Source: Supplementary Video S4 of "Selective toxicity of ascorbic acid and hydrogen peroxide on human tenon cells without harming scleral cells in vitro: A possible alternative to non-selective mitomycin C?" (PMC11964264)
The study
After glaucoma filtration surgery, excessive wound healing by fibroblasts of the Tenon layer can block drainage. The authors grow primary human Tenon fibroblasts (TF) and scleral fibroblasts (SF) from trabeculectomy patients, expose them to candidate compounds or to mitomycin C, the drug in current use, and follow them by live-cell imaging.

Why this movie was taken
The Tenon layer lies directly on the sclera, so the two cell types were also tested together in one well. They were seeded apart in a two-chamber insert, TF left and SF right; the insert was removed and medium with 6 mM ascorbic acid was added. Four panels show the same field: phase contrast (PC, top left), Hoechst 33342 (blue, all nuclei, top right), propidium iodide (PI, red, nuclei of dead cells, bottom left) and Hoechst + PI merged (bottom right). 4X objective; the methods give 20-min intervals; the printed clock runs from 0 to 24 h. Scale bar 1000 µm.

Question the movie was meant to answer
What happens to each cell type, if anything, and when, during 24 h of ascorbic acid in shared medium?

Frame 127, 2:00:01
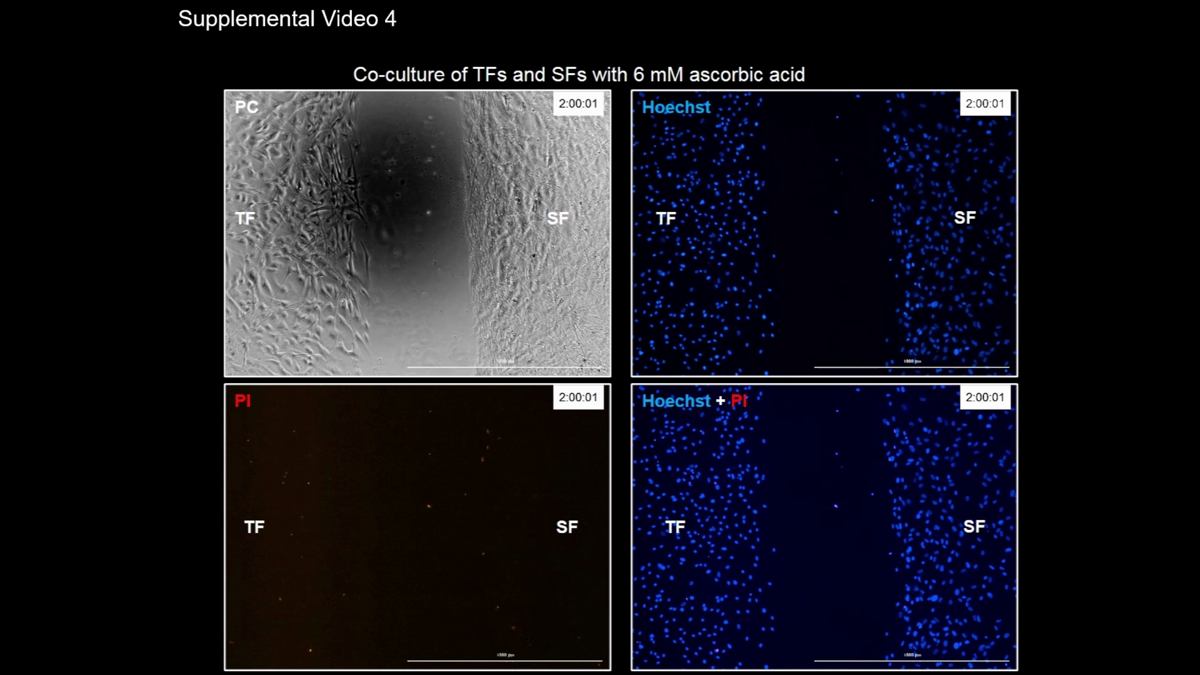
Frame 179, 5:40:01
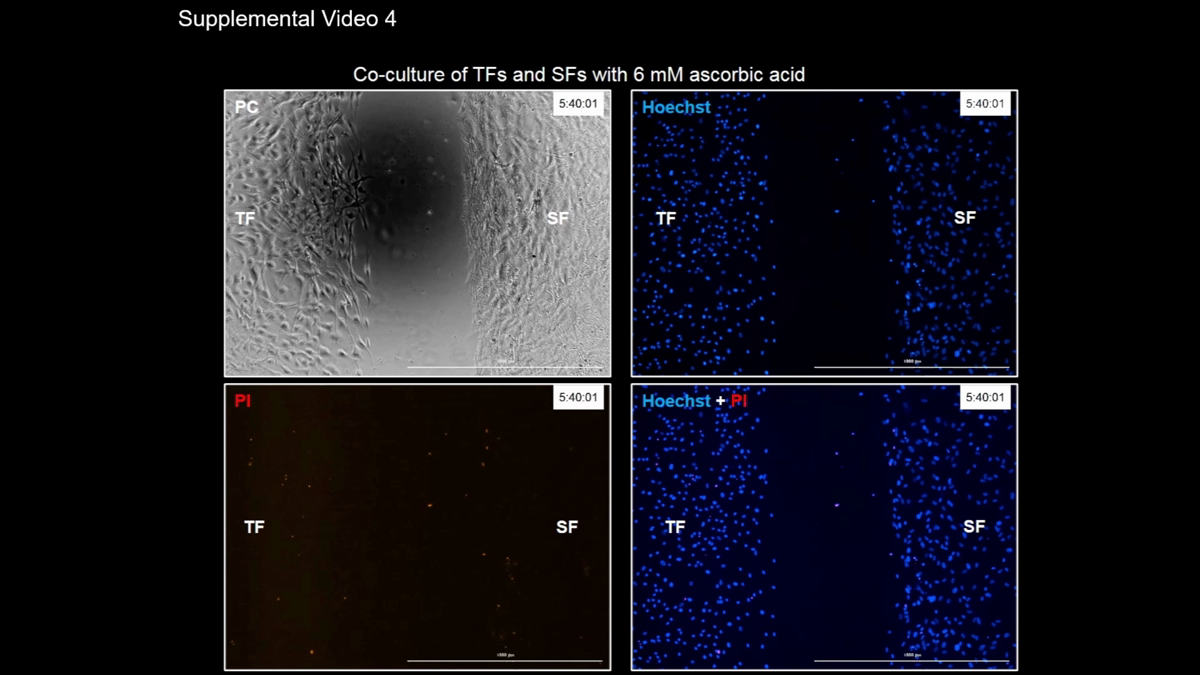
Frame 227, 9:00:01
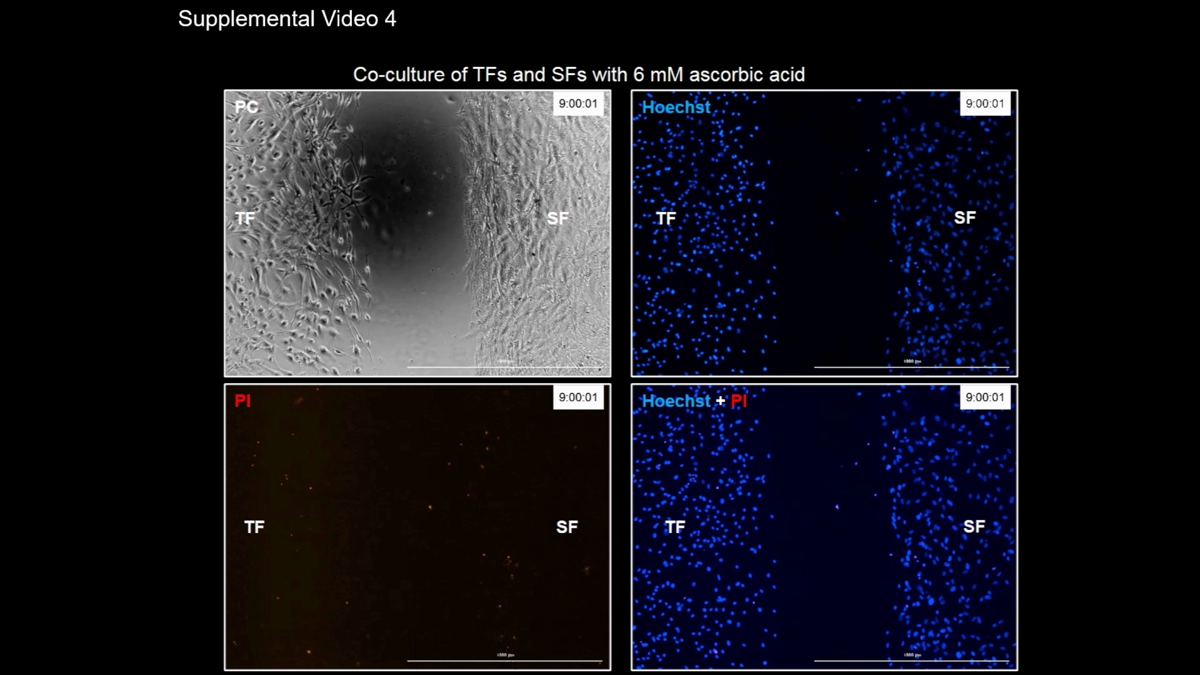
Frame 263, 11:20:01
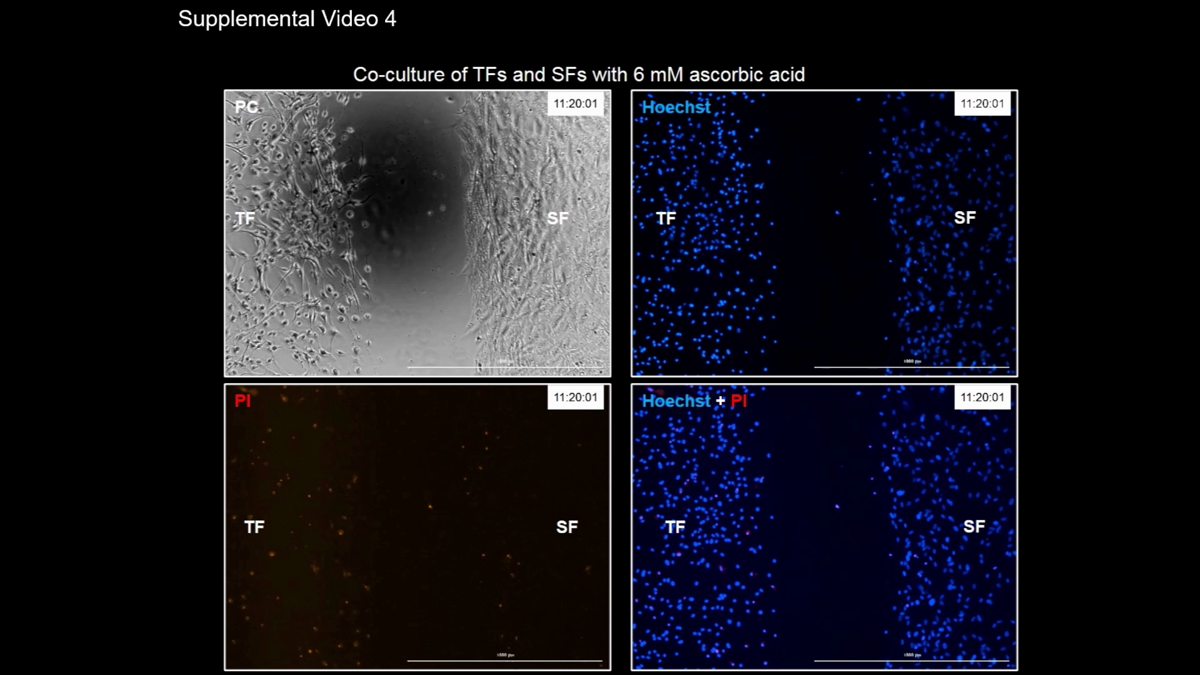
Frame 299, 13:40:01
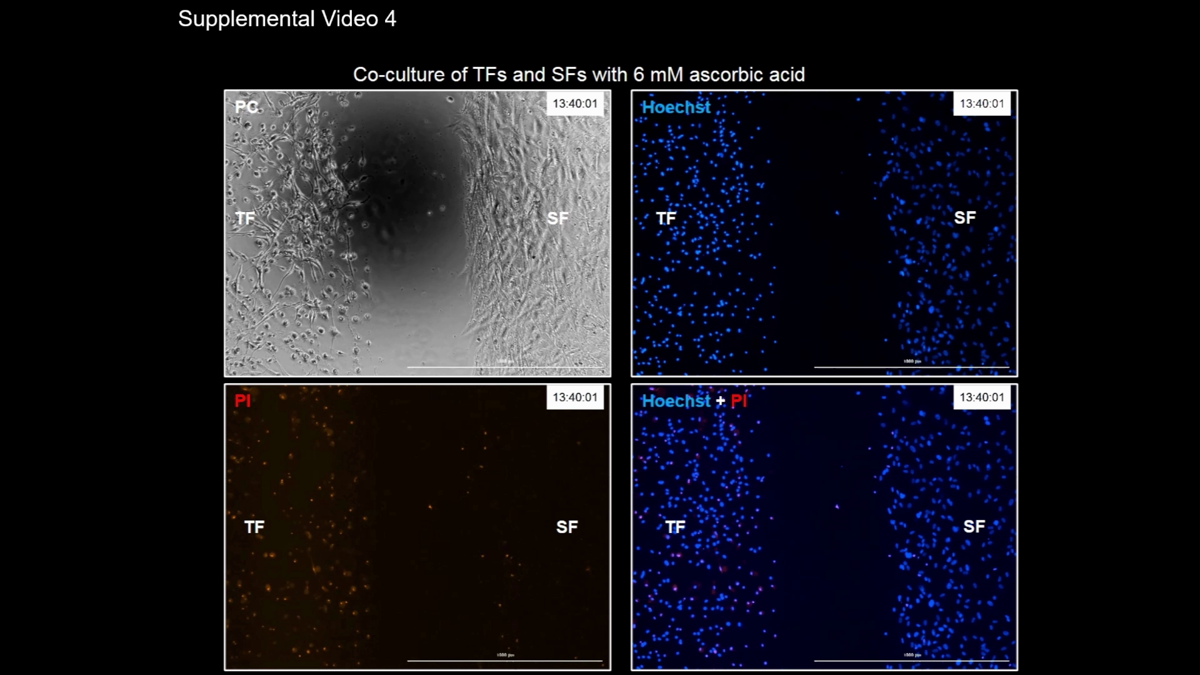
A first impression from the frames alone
Small, apparently dead nuclei in the gap travel to the scleral front. Seen in frames: one small speck drifts gradually from mid-gap to the scleral edge between about 2 h and 9 h. A second stays put until about 6-7 h, then moves the same way and arrives near 10:40. A brighter speck in mid-gap and the Tenon nuclei hold their places, so stage drift is unlikely. The paths look like roughly 200 µm, read coarsely from the contact sheets. The notes treated gap specks as static debris. Established: fibroblasts can pull on and engulf particles and apoptotic bodies. Inference: scleral processes too thin to see at 4X may be reeling dead cells in, or these are solitary motile cells that lie in the gap. Local fluid flow is possible, but it should also move other loose specks and does not easily explain the delayed start.

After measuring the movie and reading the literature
Dead nuclei drift with other loose debris
Two dead nuclei really do cross part of the empty gap to the scleral cells, but five other loose objects tracked in the same gap moved in the same general direction, one of them starting at the opposite (Tenon) edge and stopping short of the scleral cells, so passive drift is more likely than cells reeling them in; what drives the drift was not tested.

Two limits come first. No opened movie has the cell types swapped or an empty gap without scleral cells, so the decisive control is missing; and the driver of the motion was not tested.

The first reader saw correctly. Two small Hoechst-positive, PI-positive specks cross part of the gap and end at the edge of the scleral sheet. Speck A travels about 250 um between 1:40 and 8:20, with a two-hour halt. Speck B stays within about a pixel until 7:20, then travels about 240 um and arrives at about 11-12 h. Both are compact, with no cell body or process resolved, which fits dead nuclei or remnants. A mid-gap speck stays within about 2 px and both cell fields register to 0.1 px, so stage drift is excluded.

The interpretation is not supported. A phase tracker without a direction prior kept eight directed segments in the gap, from seven objects; 8 of 8 point to the lower right, and five of the seven objects are not A or B. One, a rounded body without visible Hoechst signal, leaves the dying Tenon edge, moves about 440 um in three hours and stops roughly 100 um short of the scleral front. It starts about 500 um from any scleral sheet. Another particle reaches the scleral edge and does not stay (by eye). A weak current or slope acting on poorly attached debris covers these cases; the late start of B then needs a late loss of adhesion, which is inferred.

Other wells are mixed. With hydrogen peroxide, two PI-positive specks also move right; one nears the scleral front, the other stops at a dead clump, and two more never move. In the mitomycin wells gap specks are almost all static. Against my reading: three of four PI-positive movers end at or near the scleral edge; the movement is rightward in both wells, with scleral cells always on the right; and A and B are about three times slower than the fastest bodies.

A small residue remains. Speck C later moves against the drift beside a scleral nucleus, and B's PI signal fades from 36 to 4. Capture or digestion is possible, but it rests on three specks in one well at 4X.

The passages of the source paper found by keyword, Figs 2 and 4 and the supplement pages viewed do not describe these specks. Verdict: a real movement, most likely passive drift, of low interest.

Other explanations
1. Scleral processes reel the specks in (about 8%). For: 3 of 4 PI-positive movers end at or near the SF edge; late start of B. Against: no process resolved when they start 170-200 um from the edge (4X cannot exclude thin ones); the body from the TF edge moves likewise and stops short; one S6 speck stops at a dead clump.
2. Contraction of a shared film or substrate by SF (about 6%). For: common direction toward SF. Against: D and E, among the movers, stay put.
3. Solitary motile live cells (about 3%). Against: PI-positive wherever checked, small, round, no spread body.
4. Stage drift, splice, or different specks appearing and vanishing (about 1%). Against: 0.0-0.1 px registration and continuous tracks.
Remainder about 4%: something not considered. Capture by SF after passive arrival is compatible with the best explanation and is treated under the novel case.

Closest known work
Nearest paper opened: only the source, PMC11964264 (passages); same movie, reports TF death and SF survival, nothing found on speck motion. No other paper was opened.
Leads, not tests: PMC6796833 (not opened; title), engulfment of necroptotic and pyroptotic cells by nonprofessional phagocytes, related to possible uptake after arrival but not to transport over 200 um. PMC10474042 (not opened), efferocytosis review. PMC9381800 (not opened), particle uptake by nonprofessional phagocytes.
Searches for drift or convection in culture wells found nothing relevant. Debris drifting in medium is general knowledge, uncited. Nothing is claimed as new.

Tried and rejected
First panel offset was wrong, so the phase montage in a check shows the TF side; redone with verified offsets (-407, +294 px). First gap projections used wrong crops, redone in a check. Tracking of B past frame 280 rejected. On review, calling the body from the TF edge a detached Tenon cell was withdrawn: no Hoechst contour was seen on it. Collision of that body with B as trigger rejected: at 7:20 they are about 59 px (300 um) apart. One field-wide flow pulse rejected: A pauses 4:20-6:20 while a dark particle moves. A time-shuffled tracker control was planned in a check but not run.

